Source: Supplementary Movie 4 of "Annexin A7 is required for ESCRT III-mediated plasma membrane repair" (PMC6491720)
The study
The authors wound the plasma membrane of cultured human breast cancer cells with a laser or a detergent and test what the calcium-binding protein annexin A7 (ANXA7), its potential partner ALG-2 and the ESCRT III machinery do afterwards.

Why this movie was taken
It is a representative recording of the two proteins in one experiment. The cells are MCF7-p95ErbB2 in which the ANXA7 gene was disrupted by CRISPR (A7-CRISPR), given back ANXA7-RFP (red) together with ALG-2-GFP (green). It is a single merged-colour panel, filmed live by spinning disk confocal at 37 °C in medium with calcium. A pulsed laser hits a small region (1–2 µm²) of the membrane; imaging starts before injury, but the exact time and place of the hit are not stated for this movie. The paper says overexpressed ANXA7-RFP tends to form unspecific aggregates, seen as red puncta. The printed clock runs from 0 to about 12.5 min, roughly 6 s per frame. The scale bar is labelled 4.60 µm in the frames (the supplement says 3 µm).

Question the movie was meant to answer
After a laser wound, does the distribution of ANXA7 and ALG-2 change, where and when, and what happens to the membrane at the wound?

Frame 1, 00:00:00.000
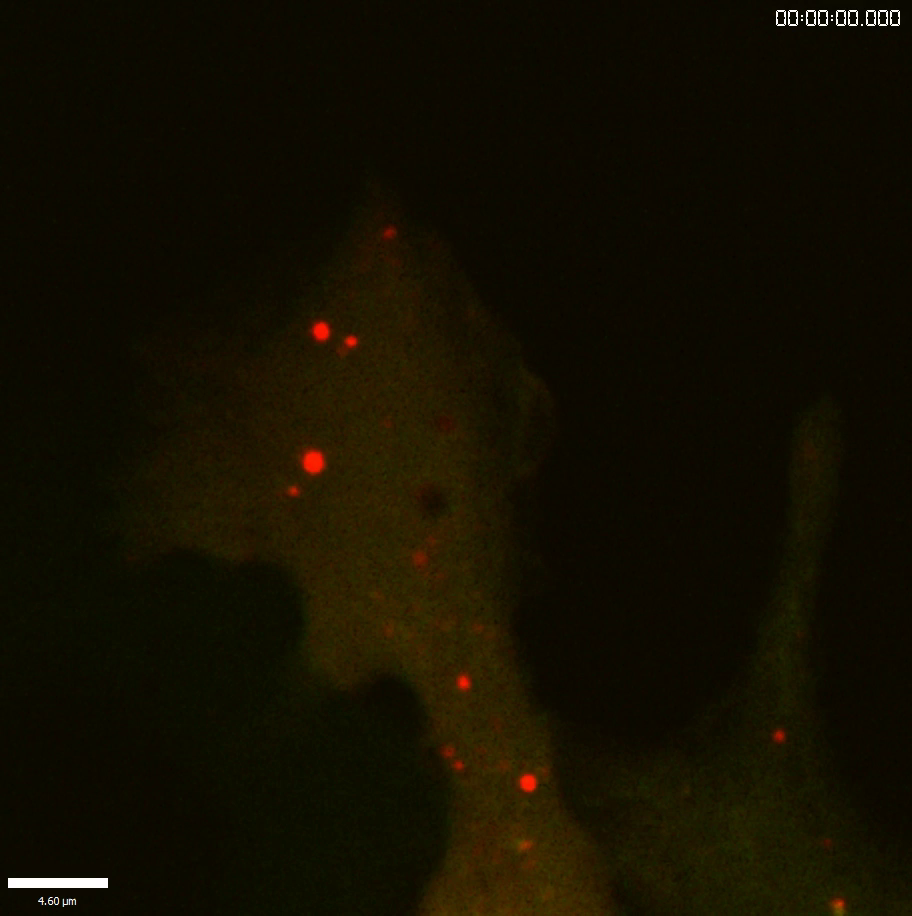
A migrating-looking breast cancer cell has spread a thin, fan-shaped lamella joined by a narrower stalk to the rest of the cell, and this plasma membrane is probably what the laser will puncture. An intact membrane keeps cytosolic calcium near 100 nM against millimolar calcium outside, so a hole would let calcium flood in. Annexins sense such a rise by binding anionic lipids, and ALG-2, a penta-EF-hand protein, changes shape with calcium and in other work recruits ALIX and ESCRT-III, which can pinch off damaged membrane. Because this cell's own ANXA7 gene is disrupted, the reintroduced ANXA7-RFP should be its main ANXA7, so the experiment can ask whether the two proteins reach a wound together.

For now the cell looks unstimulated. ANXA7 and ALG-2 are both spread through the cytosol, with no rim at the cell edge and no focal patch, as expected at low calcium. The bright, round ANXA7 puncta mostly lack matching ALG-2 enrichment and are probably the overexpression aggregates, so they should not be read as repair sites. Round areas that exclude both proteins are probably vesicles or vacuoles. The neighbouring cell, with a slender process, carries relatively less ANXA7. No wound is evident.

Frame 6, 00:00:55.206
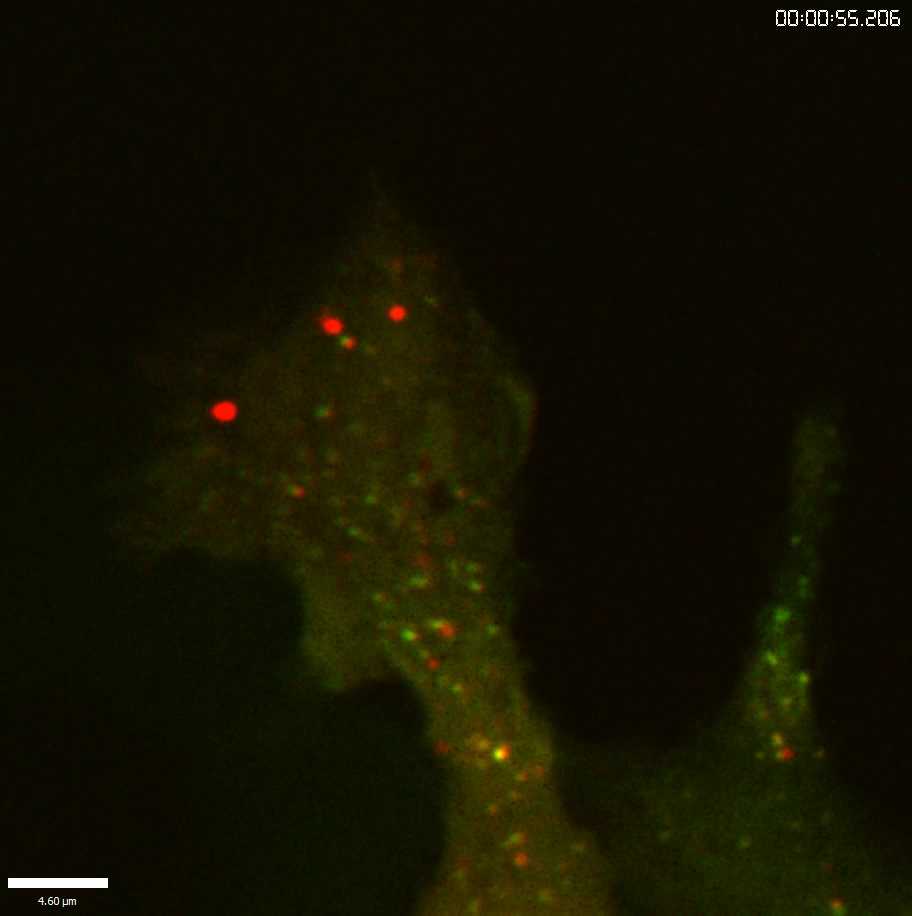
Both cells have switched to a state that looks like raised cytosolic calcium. Both proteins, evenly spread through 12 s apart from the older ANXA7 aggregates, have gathered into many small puncta by 49 s, and by 55 s their signal is stronger still, especially in the stalk and the neighbour's process. The clock skips about 37 s just before this, so the laser probably fired in the gap and the first response went unrecorded.

The puncta lie throughout the cytoplasm rather than at one spot on the membrane, so they probably mark internal membranes. In other cells, calcium-loaded ALG-2 binds Sec31A and is recruited to ER exit sites (PMC5037681). Here about two thirds of the ALG-2 puncta coincide with an ANXA7 punctum, far above chance, so the two probably load onto the same membranes, either by binding lipids independently or through each other. The neighbour's response could mean that calcium or a signal such as ATP passed between the cells, or that the two are connected.

Neither protein shows a clear rim or wound patch, and the wound site remains unidentified.

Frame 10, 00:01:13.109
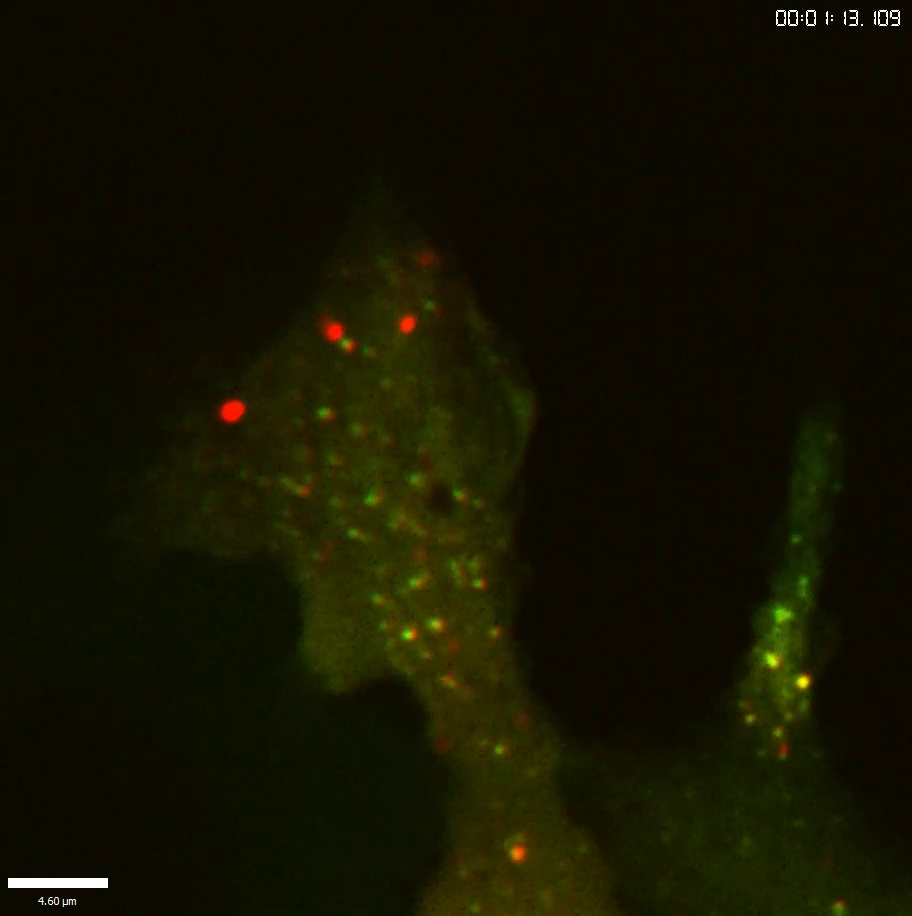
The neighbour's process is now the strongest responder. Between 55 and 73 s, ALG-2 and ANXA7 build up together near its base, and the brightest puncta grow in both proteins with ANXA7 closing the gap on ALG-2. Both were already on these sites at 49 s, so neither can be said to arrive first. This fits high calcium there, with both proteins loading onto the same membranes. Faint rounded blebs also swell from both sides of the process base from about 67 s, as happens when membrane lifts off its actin cortex; calcium entry or a nearby injury could cause that. Thickening of the process or movement into focus could add signal.

The fan-shaped cell has no comparable local build-up. Its stalk is already letting go, with far fewer bright puncta of either protein by 73 s, while puncta in the lamella slowly brighten. The wound may lie in or near the neighbour's process, but no hole, patch or shed membrane is clear, so this remains an inference. The large ANXA7 aggregates barely change, consistent with their not taking part.

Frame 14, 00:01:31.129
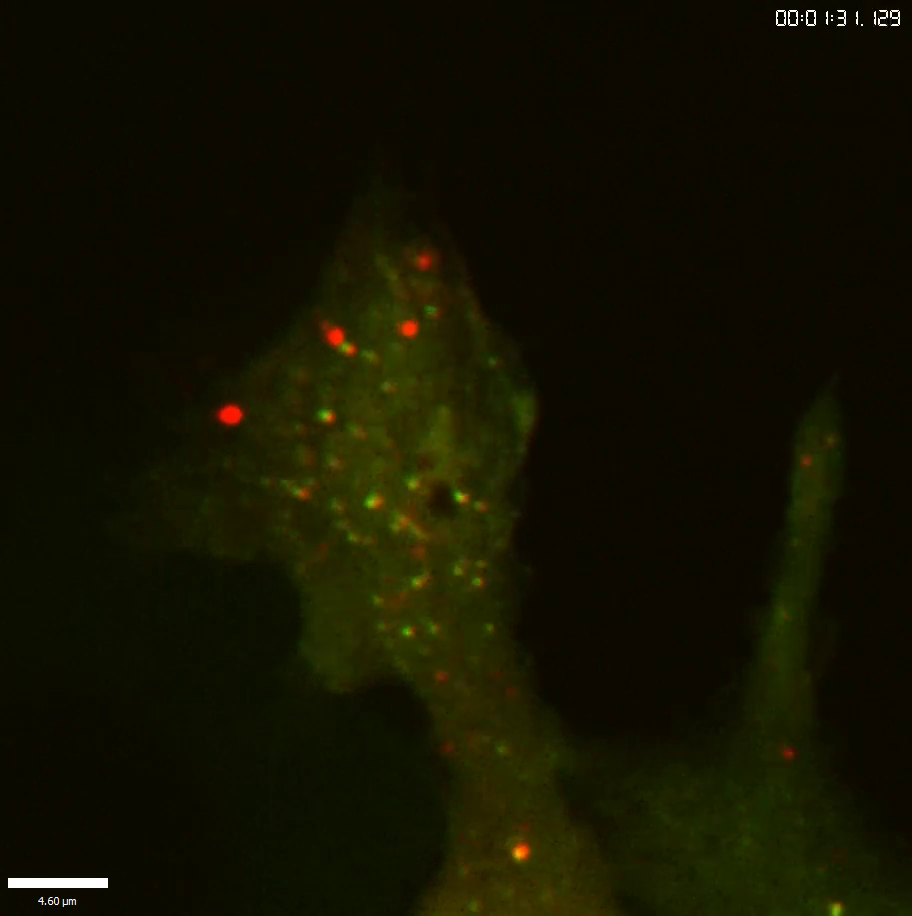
ALG-2 lets go of membranes in the neighbour's process almost at once, so the local calcium rise there has probably ended. Between 73 and 79 s its bright puncta disappear and the ALG-2 signal becomes mostly diffuse, while ANXA7 stays on several of the same sites. Those ANXA7 puncta fade within about another 12 s; the one clear spot left near the base at 91 s is an aggregate that was there before the response. Bleaching is unlikely, because puncta in the lamella persist. ANXA7 can therefore briefly outlast ALG-2 on a membrane, which argues against continuous ALG-2 binding holding it there; slower unbinding or a higher calcium affinity could explain the lag.

Near the process tip, a small punctum carrying ALG-2 at 85 s is mainly ANXA7 at 91 s, perhaps a weaker repeat of the same sequence.

In the fan-shaped cell release is moving up from the stalk, now almost clear, into the neck, while the lamella's puncta are near their brightest. A single ANXA7 punctum near the lamella tip has also brightened strongly, with little ALG-2, either through recruitment or by moving into focus. Resealing could have ended the neighbour's rise, but so could a passing calcium wave, so the wound remains unlocated.

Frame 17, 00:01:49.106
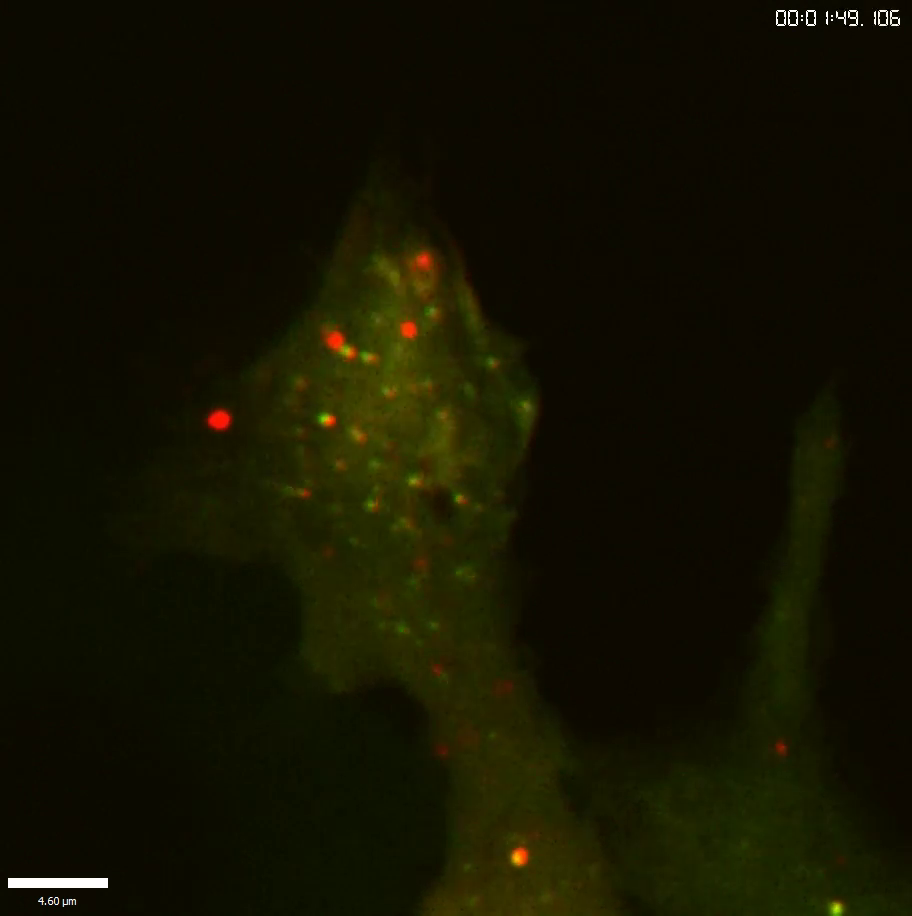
The release of ALG-2 that began in the stalk now spreads through the neck and into the lamella, as it did earlier in the neighbour but more slowly and from one end. Between 91 and 109 s the neck puncta lose most of their signal in both proteins and those in the lamella's body dim, while puncta nearer the tip brighten in both. Calcium is probably falling from the stalk side first, with the tip staying elevated longest; a local focus change could contribute, but the stalk's bright punctum stays sharp.

Many surviving puncta show ALG-2 and ANXA7 side by side with the same orientation and a gap of about 0.2 µm, which suggests an offset between exposures, so the two are probably on the same membranes. The big aggregates still lack ALG-2. In the neighbour, ANXA7 keeps fading from the process tip, extending its slow release.

The lamella's edge facing the neighbour becomes more folded, possibly from contraction. Beside the growing ANXA7 punctum near the tip, a short fold and a diffuse area begin to brighten in both proteins, which revives the lamella as a possible wound site.

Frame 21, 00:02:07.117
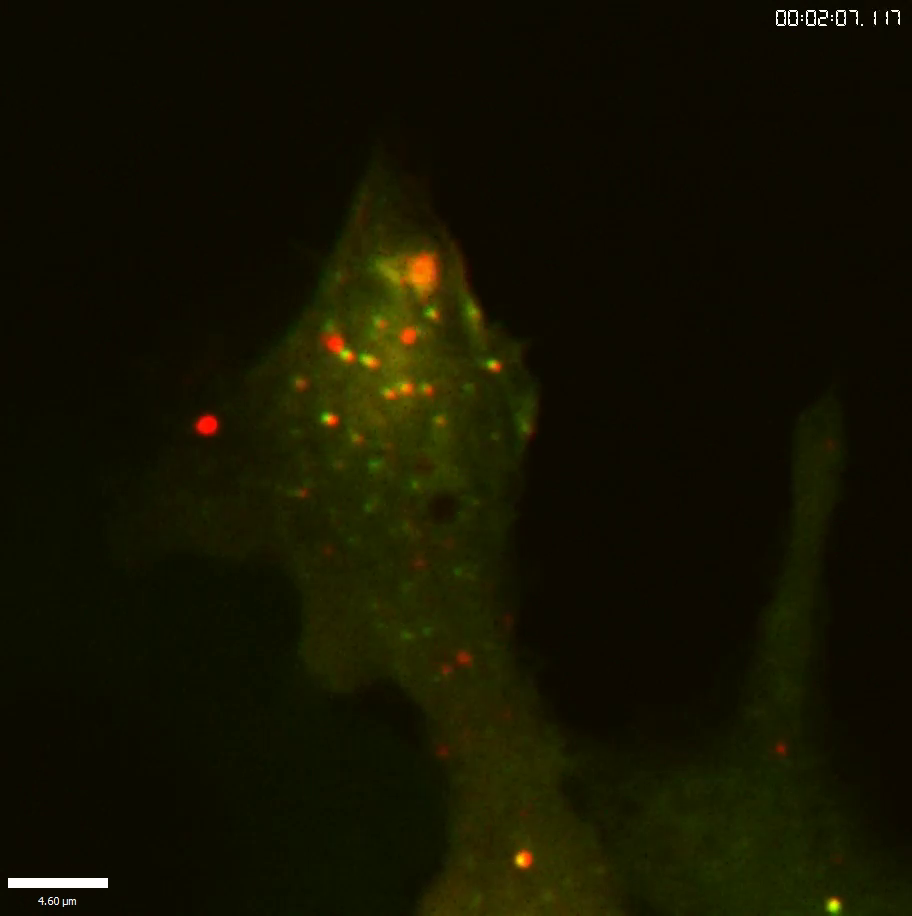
ANXA7 and ALG-2 now gather into a focal patch near the tip of the lamella, the best candidate wound site so far. A weak signal beside an ANXA7 punctum grows steadily over about 18 s into a patch just over a micrometre across. Both proteins rise together in it, and an adjoining membrane fold brightens with it. The size suits the laser target, and local calcium entry would expose anionic lipids to ANXA7 and load ALG-2. A calcium-triggered ruffle or an internal compartment gathering the proteins is also possible, and no hole is visible.

Puncta nearby and along the edge facing the neighbour brighten in both proteins, while those toward the stalk keep dimming, suggesting that calcium is now highest near the tip. A slight focus shift could add to this, but would not easily explain the steady growth of one patch.

The ANXA7 punctum at the patch has been brightening since about 55–60 s, so it may be part of the response rather than an old aggregate, and another large ANXA7 body nearby appears to gain ALG-2. The neighbour's puncta stay quiet.

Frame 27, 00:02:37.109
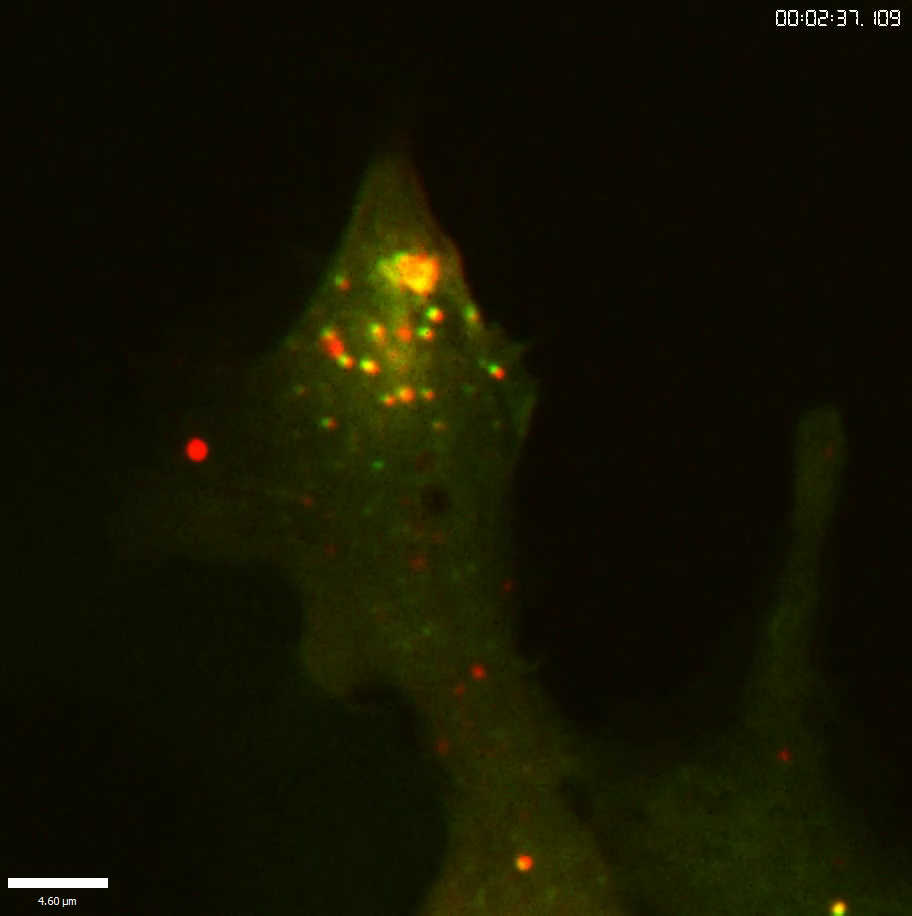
The patch near the lamella tip keeps loading both proteins. ALG-2 has climbed steadily since 127 s until by 157 s most of the patch clearly holds both. The patch and its adjoining fold keep about the same combined width while they fill in and fuse, as expected if proteins load first onto membrane already there. Only the punctum at its centre was clearly ANXA7-rich beforehand; in the fold the two proteins rise in step, and elsewhere ANXA7's signal saturates first, which makes ALG-2 look later than it need be. So the movie does not show that ANXA7 brings ALG-2 in, although in other work the two form a complex at damaged plasma membrane that helps recruit ALIX (PMC10860759).

Puncta within a few micrometres of the patch brighten in both proteins, and one newly stands out by the far edge, while those toward the stalk keep fading. This sharpens the case for calcium staying high around the tip, and strengthens the patch as the wound candidate. No hole or shed membrane is visible, so resealing cannot be judged.

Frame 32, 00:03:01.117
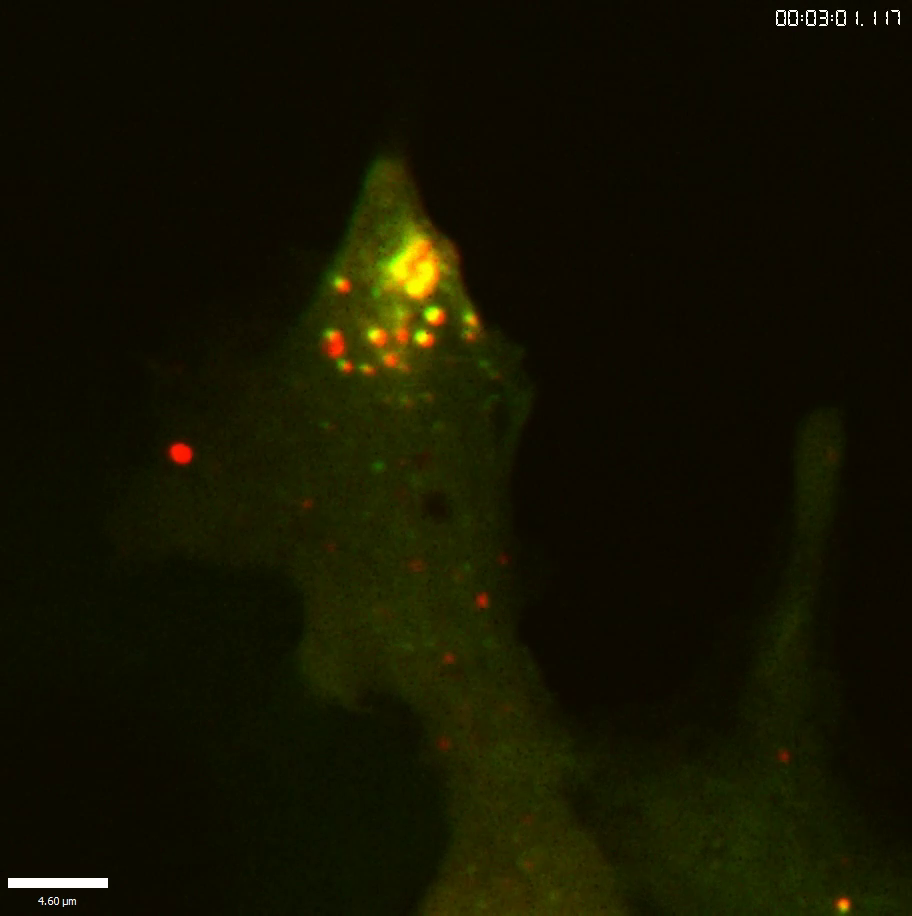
The zone where ALG-2 and ANXA7 hold on to membranes is shrinking toward the lamella tip while its core keeps loading. The patch brightens in both proteins, with ALG-2 filling in most, and its nearest puncta become larger and brighter. Those a few micrometres farther toward the stalk fade one after another, and a paired spot on the edge facing the neighbour is almost gone by 175 s. Bleaching or a focus change would not easily strengthen one group while weakening the other. Calcium is probably still entering or being released near the tip, while pumps clear it from the rest of the cell. That could mean a wound there is not fully sealed, though in another human line dye entry is already blocked as ANXA7 arrives at a laser wound (PMC13374510), so continued loading does not prove an open hole.

Between 169 and 181 s the patch changes from a fairly even mass into a curled shape with a groove poorer in ALG-2. ANXA7 can bind and draw membranes together, so the damaged membrane may be folding, though clustered vesicles could look similar. Nothing has visibly been shed.

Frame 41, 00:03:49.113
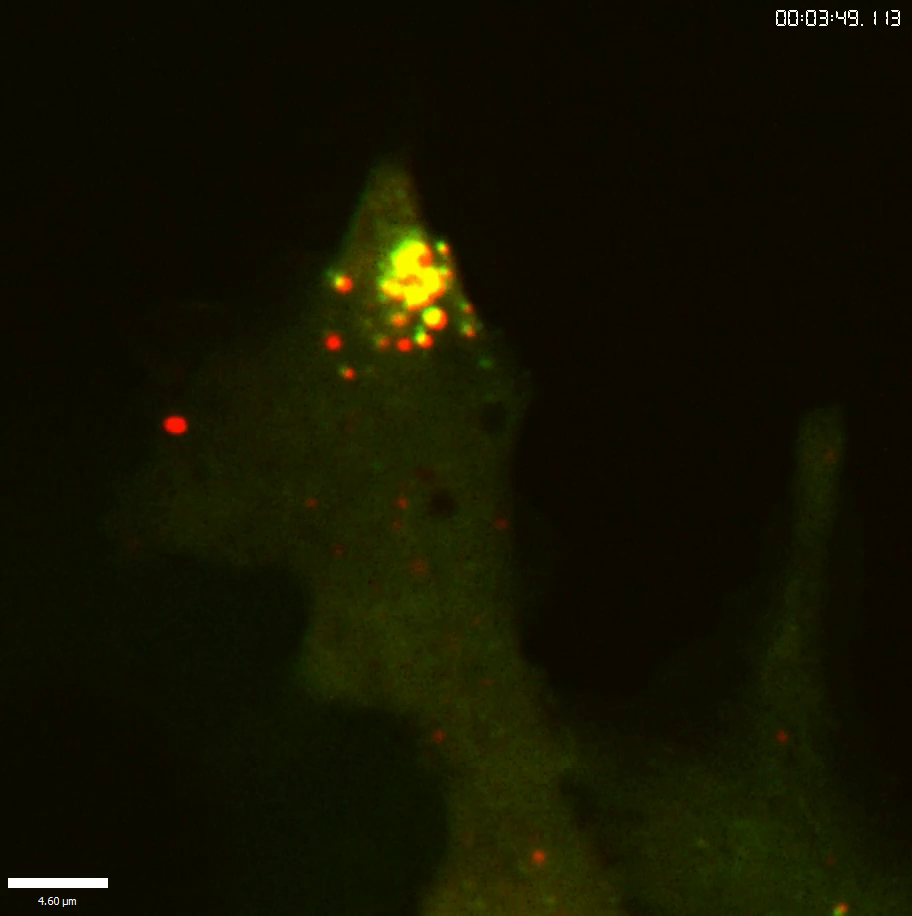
Membrane carrying ANXA7 and ALG-2 is building up at the lamella tip while the surrounding response keeps contracting. The patch gains lobes toward the stalk and now spans roughly 3 µm, up from just over a micrometre when it appeared. Small puncta that lay against it become hard to separate from it, which suggests vesicles clustering or fusing there, although saturated signal exaggerates its size. Loading onto membrane already present therefore no longer explains it all. ALG-2 fills most of the mass, leaving two pockets richer in ANXA7, and small puncta along the edge facing the neighbour gain both proteins.

A few micrometres stalkward, puncta fade or lose ALG-2 while keeping ANXA7, repeating the release order seen in the neighbour. The large ANXA7 body there also loses its ALG-2 cap, while another aggregate simply drifts through the lamella. Calcium is probably still high only near the patch. Nothing has visibly been shed, so sealing remains unproven.

The neighbour, its puncta long gone, is spreading a very thin lamella from both sides of its process, so it has recovered enough to protrude.

